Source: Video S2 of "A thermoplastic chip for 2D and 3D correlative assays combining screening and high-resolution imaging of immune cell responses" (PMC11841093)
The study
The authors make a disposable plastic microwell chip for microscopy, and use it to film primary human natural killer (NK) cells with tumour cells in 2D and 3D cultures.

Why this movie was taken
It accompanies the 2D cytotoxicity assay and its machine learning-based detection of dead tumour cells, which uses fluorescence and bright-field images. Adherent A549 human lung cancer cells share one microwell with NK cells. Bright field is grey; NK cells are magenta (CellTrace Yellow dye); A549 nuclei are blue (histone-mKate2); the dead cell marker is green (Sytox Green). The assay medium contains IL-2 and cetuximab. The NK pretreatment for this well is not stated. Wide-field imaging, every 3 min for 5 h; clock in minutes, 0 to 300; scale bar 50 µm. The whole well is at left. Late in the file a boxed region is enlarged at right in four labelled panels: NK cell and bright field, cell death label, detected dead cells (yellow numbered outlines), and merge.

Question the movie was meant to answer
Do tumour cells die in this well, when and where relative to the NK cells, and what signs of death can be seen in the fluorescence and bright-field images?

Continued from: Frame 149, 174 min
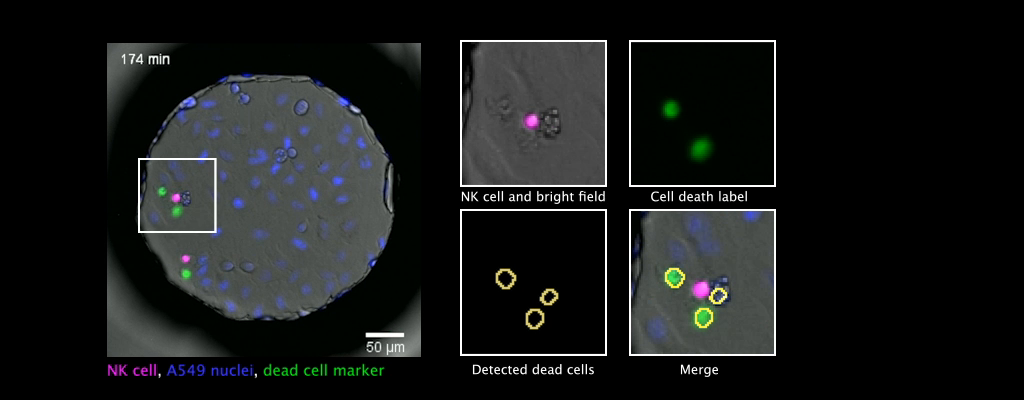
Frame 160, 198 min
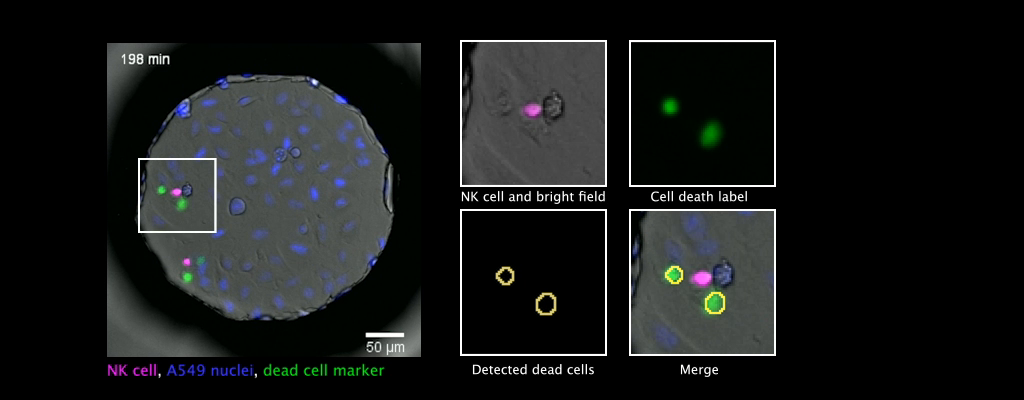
The lower NK cell has probably killed or fatally damaged a second A549 target. Over the nucleus that changed beside it, a faint Sytox haze emerges at about 174–180 min and strengthens several-fold by 198 min, while its mKate2 breaks into speckles, suggesting slow leakage. The NK cell stays about 21 µm away, centre to centre, and does not overlap the nucleus, but clear blebs lay between them and it could reach the target's spread cytoplasm. The partner nucleus stays whole and Sytox-negative.

The third upper target draws its blebs into one rounded, dark-edged body by 198 min, with mKate2 inside and still no Sytox. The detector drops it from 189 min. Late apoptosis with an intact membrane still fits best, but that loss of the call and the consolidation leave survival possible. The upper NK cell stays attached, elongating toward it. They move together with the first victim's nucleus, by roughly 7–12 µm, supporting tethering.

Away from the NK cells, a round A549 cell divides by 180 min, earlier pairs flatten and another cell rounds up, all Sytox-negative.

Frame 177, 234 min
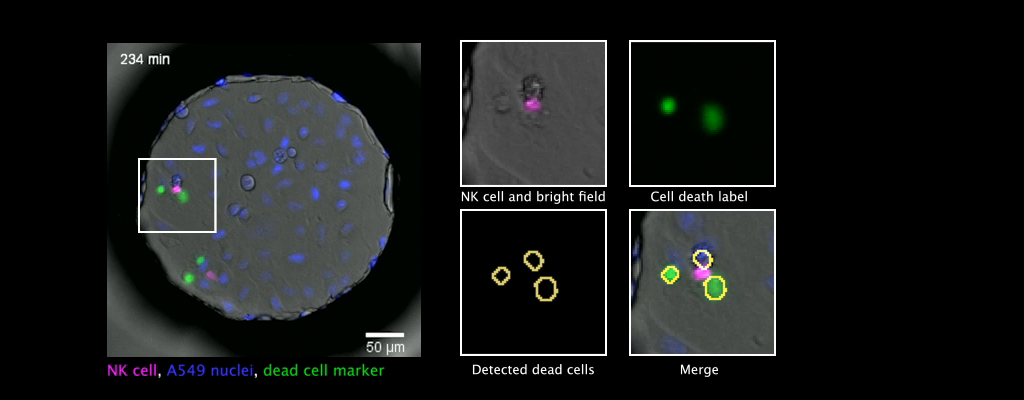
The third upper A549 target resumes falling apart while still excluding Sytox, so apoptosis with an intact membrane now looks likelier than the survival I left open. Its rounded body turns spiky by 216 min and breaks into irregular blebs by 222 min, with mKate2 still inside. The detector outlines a speck at 228 min and a larger area by 234 min, again without Sytox. The remains swing about a quarter turn around the nearly stationary NK cell, and the larger dead nucleus drifts about 10 µm toward it, as expected if all are tethered. Still holding on, the NK cell spreads diffusely over the margin of that dead nucleus at 219–228 min, then compacts.

The second lower target's Sytox sharpens from a haze into a bright spot, confirming its death. The lower NK cell presses against it and the neighbouring mKate2 nucleus at 201 min, then runs along that neighbour through about 219 min, stretching as it goes. It ends roughly 37 µm from its 198 min position. The neighbour has been within reach for long enough to be hit, but shows no damage yet.

Mid-well, a round A549 cell divides by about 216 min and another rounds up nearby, both Sytox-negative.

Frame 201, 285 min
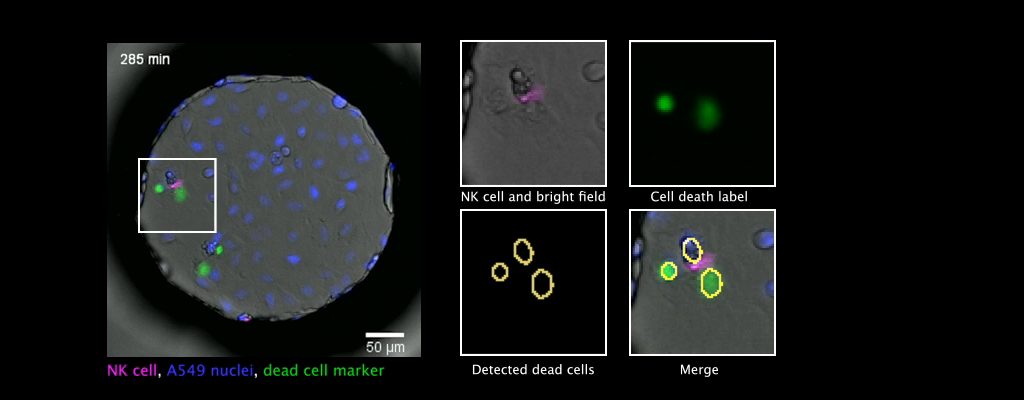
The lower NK cell leaves trouble behind it: a third A549 cell now appears to be dying at that site. Just after the NK cell reaches the well wall at 255 min, the mKate2-labelled neighbour of the second victim turns dark-edged at 258 min and collapses into a cluster of blebs by 264 min, still excluding Sytox. The NK cell had run alongside this cell at 201–219 min, so a delayed hit some 40–55 min earlier is plausible, although a synapse cannot be resolved. Both nearby Sytox-positive nuclei jump about 21–23 µm inward between 255 and 258 min, with the NK cell well away. That coincides with the collapse, so contraction of the dying cell probably pulls them.

The third upper target remains vesiculated, outlined by the detector and Sytox-negative, more than two hours after retracting. Apoptosis still fits, but such prolonged membrane integrity is striking. Its NK cell stays attached, becoming stretched and branched by 276 min, then diffuse.

Mid-well, a round A549 cell divides by 243 min and its Sytox-negative daughters later flatten; another rounds up at the patch's inner border.

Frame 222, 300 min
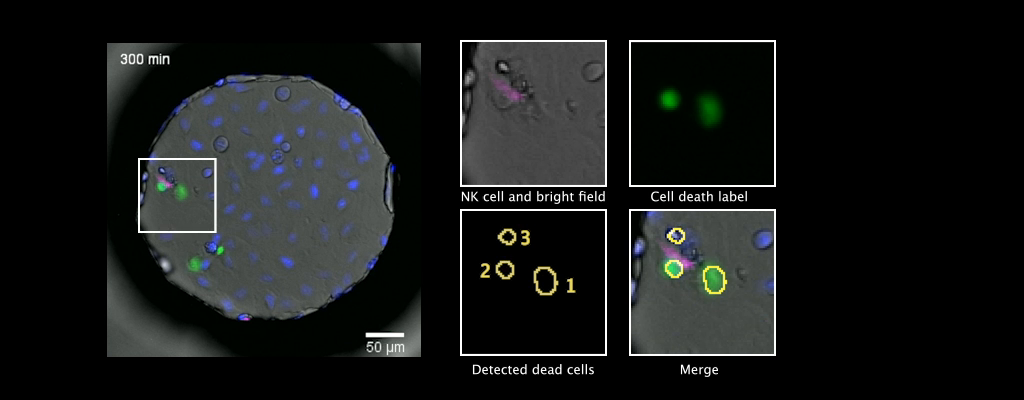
The third upper A549 target is breaking into separate pieces, yet still keeps Sytox out about 2.5 hours after retracting. By 297 min a rounded, mKate2-positive body stands apart from loose granules, and the detector's outline shrinks to that body alone, as expected of apoptotic fragmentation with membranes still sealed. The upper NK cell shifts to the smaller dead nucleus at 294 min, balls up at 297 min, then stretches about 25 µm between remains and dead nucleus by 300 min, so it is still motile but has not left.

At the lower site, the blebbed third cell also stays Sytox-negative. The larger dead nucleus there drifts about 10 µm toward the wall while the smaller one hardly moves, so they are not rigidly linked.

Two distant A549 cells round up by 297 min, probably for mitosis. By the end, four Sytox-positive deaths and two probable Sytox-negative ones all lie near NK cell paths, while most of the distant lawn stays spread or divides. One exception is a round mid-well cell with mottled mKate2, which with a small round partner has neither divided, flattened nor taken up Sytox since early on; it may be arrested, or dying without NK contact. The pattern still favours contact-dependent killing, though perforin, death receptors and CD16 remain untested here.

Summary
NK cells crawl over an A549 lawn and kill cell by cell, probably through contact-delivered hits, and Sytox reports the later membrane failure. At 0 min no A549 cell took up Sytox. The upper NK cell reached a first target by 15 min and left by 36 min, as Sytox began to rise there; the detector called it at 39 min. It then touched a near-wall target from 36 min, which blebbed and began taking up Sytox by 57 min while the NK cell's rear was still close. It stayed with a third target from about 57 min. That cell retracted and blebbed at 144–153 min, fragmented by 297 min and never visibly took up Sytox. The lower NK cell docked by 9 min beside an A549 cell that took up Sytox from 42–45 min; a second leaked from about 174–180 min, and a third blebbed without Sytox by 258–264 min. Elsewhere, A549 cells rounded, divided and flattened throughout, and one crawled in between the dead cells. Granule killing fits the fast deaths and apoptosis fits the blebbed ones, but neither pathway was imaged.

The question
Yes, tumour cells die. I count four Sytox-positive deaths and two probable Sytox-negative ones, all near NK cell paths. The 63 min frame shows two detected deaths in the patch and one beside the lower NK cell; 153 min shows the third patch target blebbing against the NK cell; 300 min shows three numbered calls, only two of them Sytox-positive. In the study's companion movie of another A549 well, cells marked as kills can also lack visible Sytox for over 100 min. Bright-field signs were granularity, retraction, blebbing and fragmentation; mKate2 nuclei became mottled or broken. Those signs are not specific: dividing and crawling cells blebbed too, one round, mottled mid-well cell stayed unresolved far from NK cells, and the detector briefly outlined an NK cell at 15 min. The movie answers timing and place clearly, but NK causation only partly: there is no NK-free well and synapses are not resolved.

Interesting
1. The upper NK cell's kills changed from about 20 min with Sytox to almost 90 min without it. NK cells are reported to use granules first and death receptors for a final kill (PMC12064871); that could apply here, or the target may simply be tougher. Confidence: high for the timing, low for the cause. Test with granzyme B and caspase-8 reporters, perforin inhibition and FasL/TRAIL blockade over many series.

2. The NK cell left its first two targets around the time they were damaged but stayed with the third for about four hours, while nearby dead nuclei moved with it. Blocking CD16 shedding prolongs NK contact with antibody-coated targets (PMC6122987), so persistent CD16–cetuximab binding might delay release here. Confidence: moderate for tethering, low for mechanism. Test with CD16 shedding inhibitors, Fc-silent cetuximab and membrane labels.

3. The second lower target leaked with the NK cell about 21 µm from its nucleus, and the third collapsed roughly 40–55 min after the NK cell ran alongside it, suggesting contact through thin cytoplasm or delayed hits. Confidence: low. Test with A549 membrane and calcium reporters, plus NK-free wells.

